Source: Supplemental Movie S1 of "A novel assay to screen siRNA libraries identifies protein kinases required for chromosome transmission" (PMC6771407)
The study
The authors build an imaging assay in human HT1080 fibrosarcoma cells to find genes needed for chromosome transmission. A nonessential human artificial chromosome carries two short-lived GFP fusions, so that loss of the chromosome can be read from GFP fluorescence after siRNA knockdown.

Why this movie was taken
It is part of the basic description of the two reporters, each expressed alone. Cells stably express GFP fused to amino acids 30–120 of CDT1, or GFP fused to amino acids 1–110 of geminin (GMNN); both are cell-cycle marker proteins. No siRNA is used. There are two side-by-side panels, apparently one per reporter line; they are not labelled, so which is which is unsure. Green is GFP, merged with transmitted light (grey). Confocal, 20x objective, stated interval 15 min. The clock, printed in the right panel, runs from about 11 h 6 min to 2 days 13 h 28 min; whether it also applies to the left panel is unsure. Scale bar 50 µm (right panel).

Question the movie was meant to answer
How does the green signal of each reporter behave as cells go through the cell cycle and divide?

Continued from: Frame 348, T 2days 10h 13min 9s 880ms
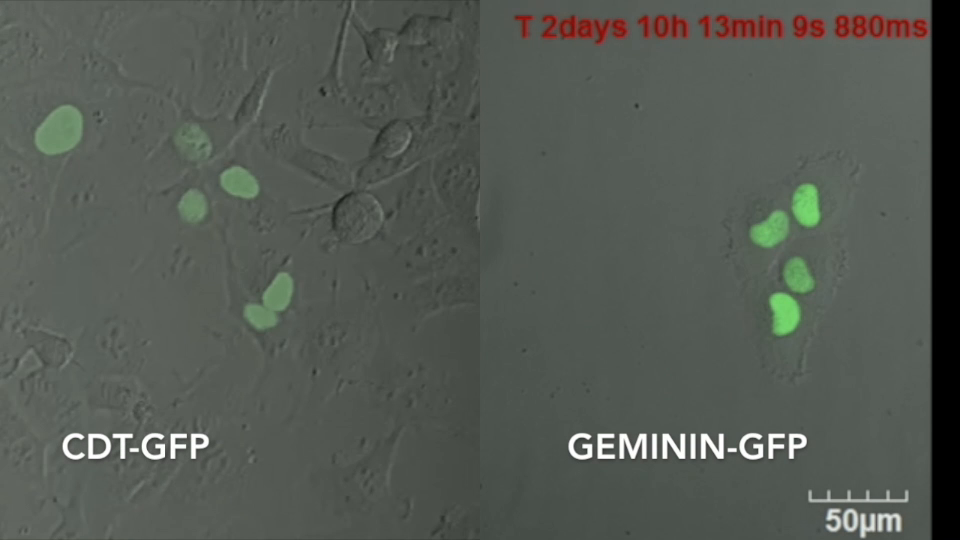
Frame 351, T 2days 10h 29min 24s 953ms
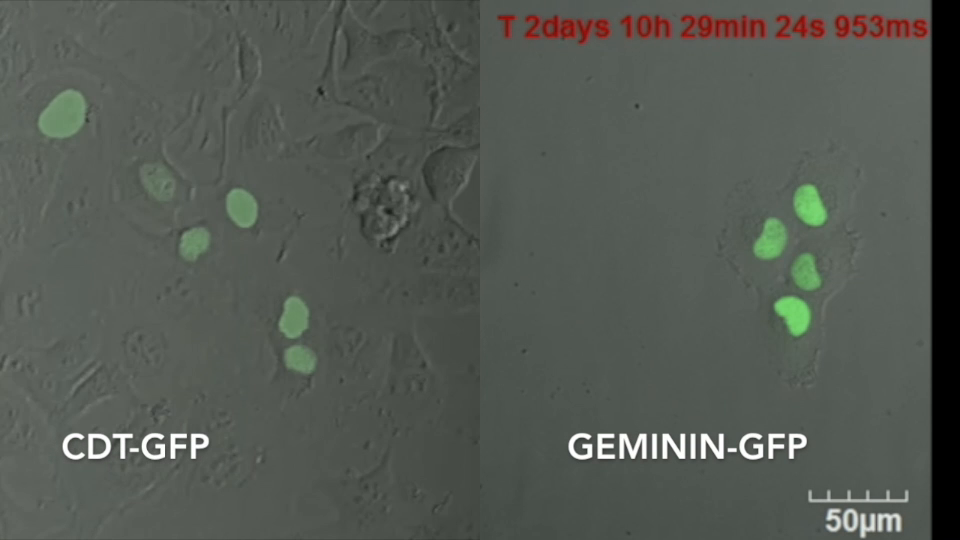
The dark neighbour that had rounded up now enters a violent cortical contraction. It stays a smooth sphere until the last step, then becomes a knobbly cluster of blebs, still without GFP. Two earlier dark cells blebbed like this around division and at least one respread, so anaphase or cytokinesis between scans is likely. I cannot see two daughters this time, however, so apoptosis remains possible until it respreads. The smaller rounded and ragged cells nearby have flattened, which argues against a general wave of death.

The CDT1 family holds its G1 signal. The lower two nuclei move apart, and the brighter one becomes notched, probably deformed by cytoskeletal forces as its cell crawls. The S-phase nucleus stays faint with dark, probably nucleolar, patches, so its residue persists.

The geminin nuclei shift only slightly, and the lowest one bends further into a kidney shape. All keep intact, GFP-filled nuclei, so mitosis has not begun and APC/C is probably still off.

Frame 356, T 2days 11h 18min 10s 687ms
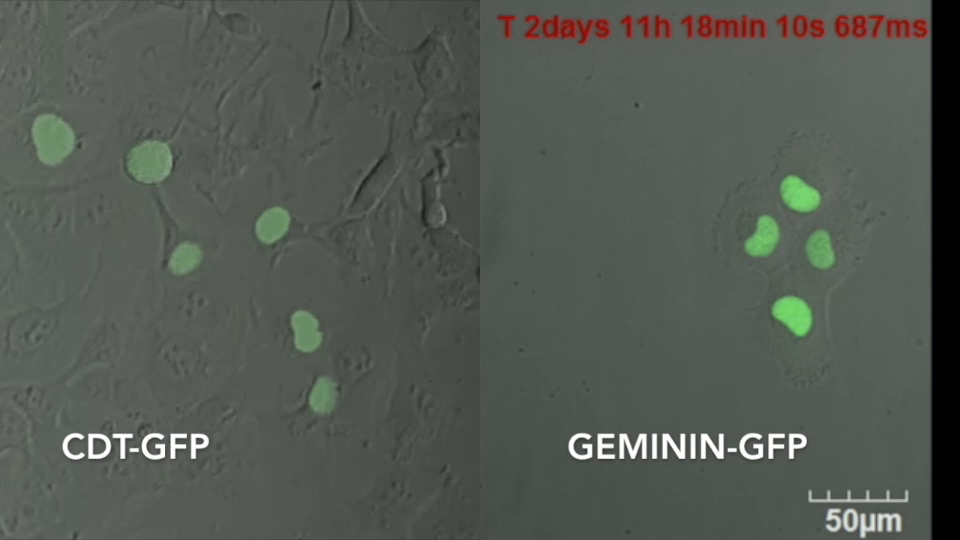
The CDT1 cell that faded near 7 h now appears to enter mitosis. Its faint nucleus gives way to GFP throughout a contracting cell by 10 h 45 min, and the cell becomes a smooth, brighter sphere with retraction fibres by 11 h 18 min. Visible GFP rises two- to threefold in a single scan as the cell contracts, too abruptly for new synthesis alone. A thicker cell filling more of the optical section probably contributes, together with reporter accumulating as SCF-Skp2 targeting weakens. Only about 4 h separate obvious dimming from rounding, a short time for S and G2, whereas its two earlier siblings took about 7 h. In this cell reporter loss, which was never complete, may therefore have lagged S-phase entry, so its G1 length is probably overestimated.

The dark blebbing neighbour resolves into two smooth, adjoining cells that flatten, making division much likelier than apoptosis. The other CDT1 nuclei keep their GFP.

The geminin nuclei spread into a looser diamond as their shared gap widens, but remain intact and bright. The earliest have held reporter for about 15 h, close to the previous generation's 14 h, so mitosis may be near.

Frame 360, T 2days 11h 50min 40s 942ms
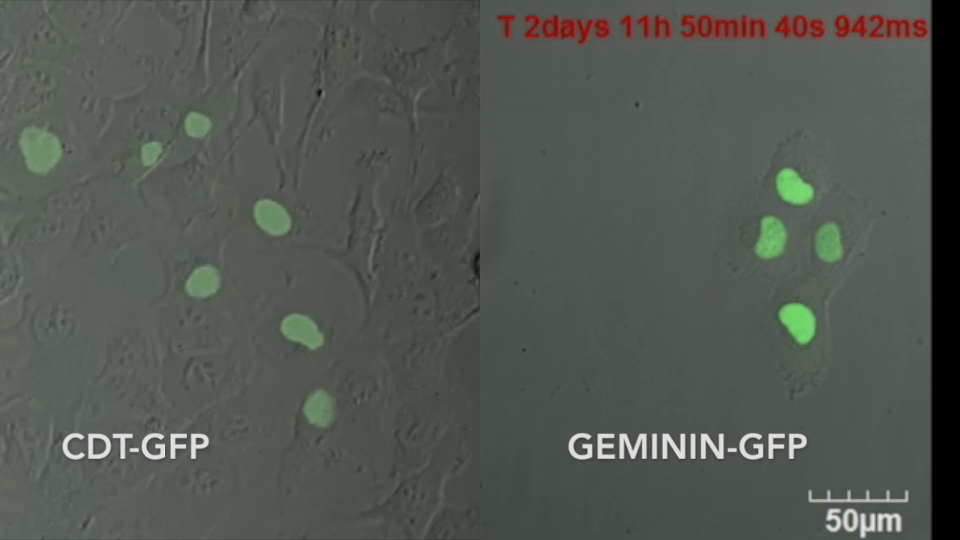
The CDT1 cell that left G1 last completes mitosis, confirming that its rounding was mitotic. Within one 16-min step the sphere becomes two separated daughters with GFP throughout and a thin strand between them, probably the intercellular bridge. By 11 h 50 min, GFP has gathered into a small, compact body in each. As in its sibling's division, such rapid gathering suggests import into re-forming nuclei. The reporter is therefore redistributed through mitotic exit rather than destroyed, opposite to geminin.

Seven GFP-positive nuclei now fit a family of four in which three have divided. The large nucleus, probably the undivided fourth, still holds its reporter about 27 h after birth by the approximate clock. It may be in a prolonged G1 or arrest, or may not be clearing the fragment.

The other daughter nuclei keep their GFP. The geminin nuclei shift and turn but stay intact and bright, so APC/C activation and mitosis have not begun.

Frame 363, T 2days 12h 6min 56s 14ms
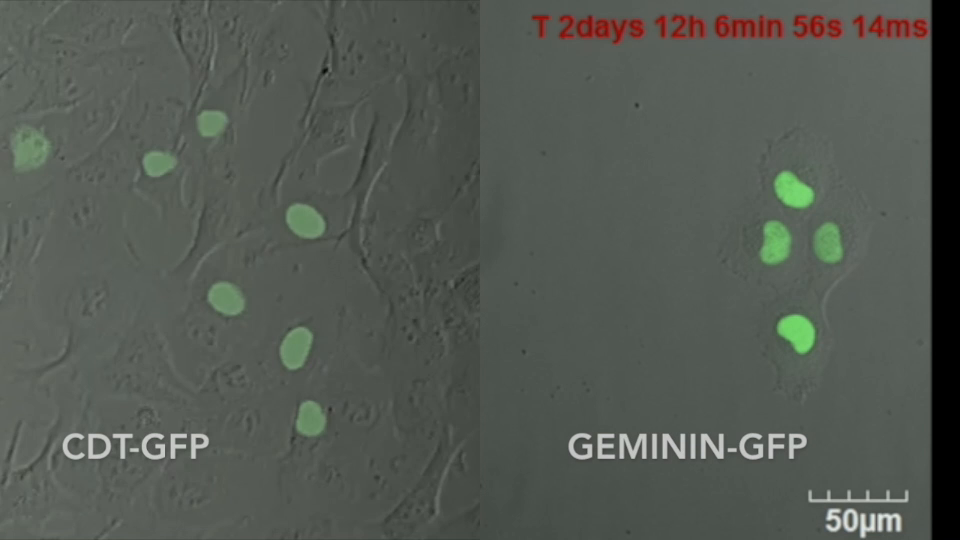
The last undivided CDT1 sibling now seems to be clearing its reporter. Its large nucleus goes from nearly uniform to mottled, then clearly dimmer with dark, probably nucleolar, patches, while it stays interphase-shaped. The same patchy dimming preceded loss in its siblings, so SCF-Skp2 targeting at or after S-phase entry is the likeliest cause. This weakens my earlier suggestions of arrest or failed degradation and favours a very long G1. A focus shift remains possible until the loss continues.

The newest daughters expand their compact nuclei, as expected when chromatin decondenses and nuclear import continues; one is briefly irregular and blurred, then smooth and teardrop-shaped. The other four young nuclei keep their GFP, consistent with G1. The notched one rounds into an oval, so its dent was probably a temporary deformation by the moving cell.

The four geminin nuclei only shift and bend slightly. They remain intact and GFP-filled, the late one still dimmest, so neither mitotic entry nor APC/C-driven destruction has begun.

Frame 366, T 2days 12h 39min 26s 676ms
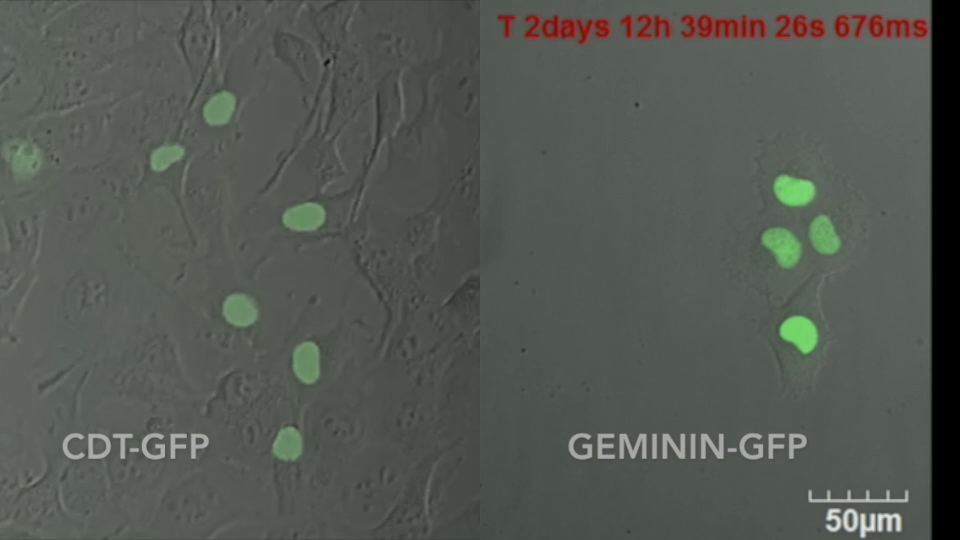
The last CDT1 sibling continues to clear its reporter. Its nucleus dims further and large dark patches, probably nucleoli, break up the remaining GFP, while the cell shows no rounding. Continued loss makes a focus shift less likely and supports SCF-Skp2 targeting at or after S-phase entry, following a very long G1. The newest daughters keep their GFP: one nucleus has expanded into a smooth oval, while its sister is pinched in the middle, perhaps squeezed by its cell's cytoskeleton as it spreads. The four older young nuclei also hold their reporter, as expected in G1.

In the geminin family, all four nuclei remain intact. The middle nucleus opposite the late sibling becomes somewhat dimmer and more mottled as it bends; flattening or a small focus shift is likelier than APC/C destruction, which would be expected only after mitotic entry. The lowest cell draws in its sides and its edges sharpen. This could be early retraction before mitosis, but its bright, intact nucleus fits ordinary migration equally well.

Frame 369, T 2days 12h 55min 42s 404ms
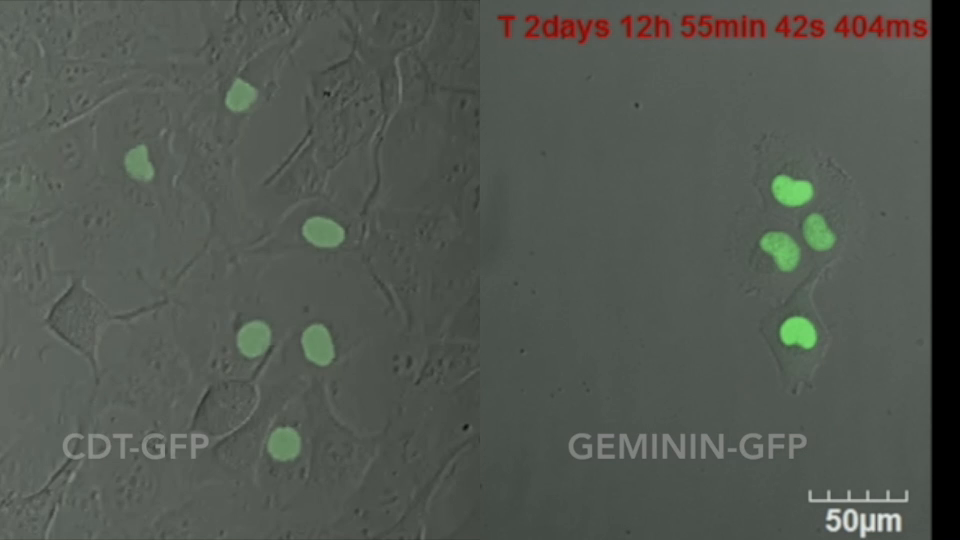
The last CDT1 sibling nearly finishes clearing its reporter. Its nucleus is still just inside the field at 12 h 55 min, but GFP there is down to a faint trace around dark, probably nucleolar, patches, less than a quarter of its level before 11 h 50 min. Most of the loss therefore takes little more than an hour in a cell that has not rounded, which supports SCF-Skp2 targeting rather than a focus shift. The six daughter nuclei keep their GFP, consistent with G1. The newest daughters' nuclei are still being reshaped: the pinched one becomes teardrop-shaped, then notched, and its sister turns angular, probably under uneven cytoskeletal forces as their cells move. Two dark neighbours pull in their margins, one leaving thin processes and the other becoming compact and oval; this could precede mitosis, but neither has fully rounded.

In the geminin family, the lowest cell draws in further to a sharp-edged diamond with a narrow tail, which makes premitotic retraction somewhat likelier. Its nucleus only bends, however, and remains sharply bounded, so envelope breakdown has not occurred. The mottled middle nucleus dims no further, again arguing against APC/C-driven destruction.

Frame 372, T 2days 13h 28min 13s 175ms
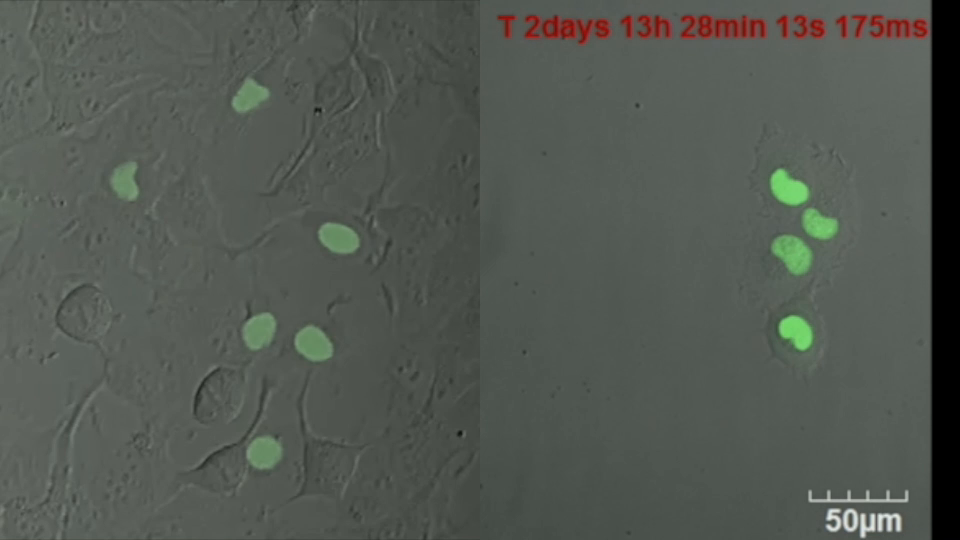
The lowest geminin cell now looks close to mitosis: it draws its pointed ends in and changes from a diamond to a nearly round outline about 29 µm across, much like the first mitotic cell. Its GFP stays in a sharply bounded, kidney-shaped nucleus, so the envelope is still intact and APC/C has not begun destroying the reporter. This fits late G2 or prophase, when cells in other work loosen their adhesions, but the movie ends before mitosis can confirm it. Its siblings keep their GFP in bent, intact nuclei.

In the CDT1 panel, the two compacting dark neighbours are probably in mitosis. One becomes a full sphere still tethered by a thin process, and the other shows a faint bar across its middle, possibly a metaphase plate; neither has cleaved or gained GFP. The six daughter nuclei hold their reporter, as expected in G1, although the upper pair become more notched and angular, probably from forces in their spreading cells.

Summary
Each reporter's level reflects synthesis against timed destruction. In other work, APC/C removes the geminin fragment from late mitosis through G1, and SCF-Skp2 removes the CDT1 fragment from S phase [PMC10958192].

The first geminin cell divided by 11 h 54 min and lost GFP by 12 h 43 min. Nuclear GFP returned faintly at about 16 h and rose into the next day. Its daughters divided by 1 day 7 h 41 min and 8 h 29 min, and each pair was dark about half an hour later. Their progeny regained GFP between about 1 day 19 h and 2 days 0 h 28 min and kept it to the end, when one cell was rounding.

CDT1 times could be up to 8% short, but that panel's steps match the stated 15-min interval on the printed clock. The first daughters gained nuclear GFP after division; one began fading near 22 h 30 min and the other near 1 day 0 h 40 min, and both were empty by about 3 h 40 min. GFP reappeared faintly before they divided by 7 h 57 min. The four progeny began clearing it at different times, from about 1 day 22 h to 2 days 11 h 50 min, and three divided again.

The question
The movie answers this partly. Geminin-GFP is nuclear in interphase, spreads through the cell at mitosis, disappears within about half an hour of cleavage in the second round, stays absent for hours, then rebuilds. The bright first frame, dark cells at 1 day 12 h and bright nuclei at 2 days 8 h 51 min show this. CDT1-GFP does the reverse after division: it fills daughter nuclei (1 day 12 h; end) and fades later while cells remain spread (2 days 8 h 51 min). It also returns before division and fills the mitotic cell (2 days 11 h 18 min). Mitosis and division are directly visible, but G1 and S phase are inferred because no DNA-synthesis marker is present. Only one family per reporter was followed.

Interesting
CDT1-GFP reappears before mitosis. Two cells rounded about 7 h after fading began, but one did so after only about 4 h, without clearing fully. SCF-Skp2 targeting may weaken in G2, and in that cell reporter loss may lag S-phase entry. I am fairly sure of the return but unsure of the cause; cell rounding also brings more reporter into the optical section. Imaging with a PCNA replication marker and measuring reporter half-life after blocking translation would separate these.

Siblings differ: the four CDT1 cells begin clearing over roughly 14 h, and the last geminin sibling restarts 4–5 h late. The two earliest CDT1 cells are sisters from the mother with the lobed nucleus, and the two latest are sisters from the other mother. Inherited CDK2 activity or p21 could set G1 length; in other work, p21 built up in mothers during G2/M biases daughters toward quiescence [PMC10359942]. The spread and pairing are clear, but one family cannot establish inheritance and the cause is a guess. A CDK2 sensor with p21 imaging, in many families, would test it.

Some neighbours in the CDT1 panel divide without gaining GFP, so they may have silenced or lost the reporter, or express too little. This is fairly certain for the few followed. In a chromosome-loss assay such cells could mimic loss. Proteasome inhibition, reporter DNA FISH and recloning would distinguish the causes.

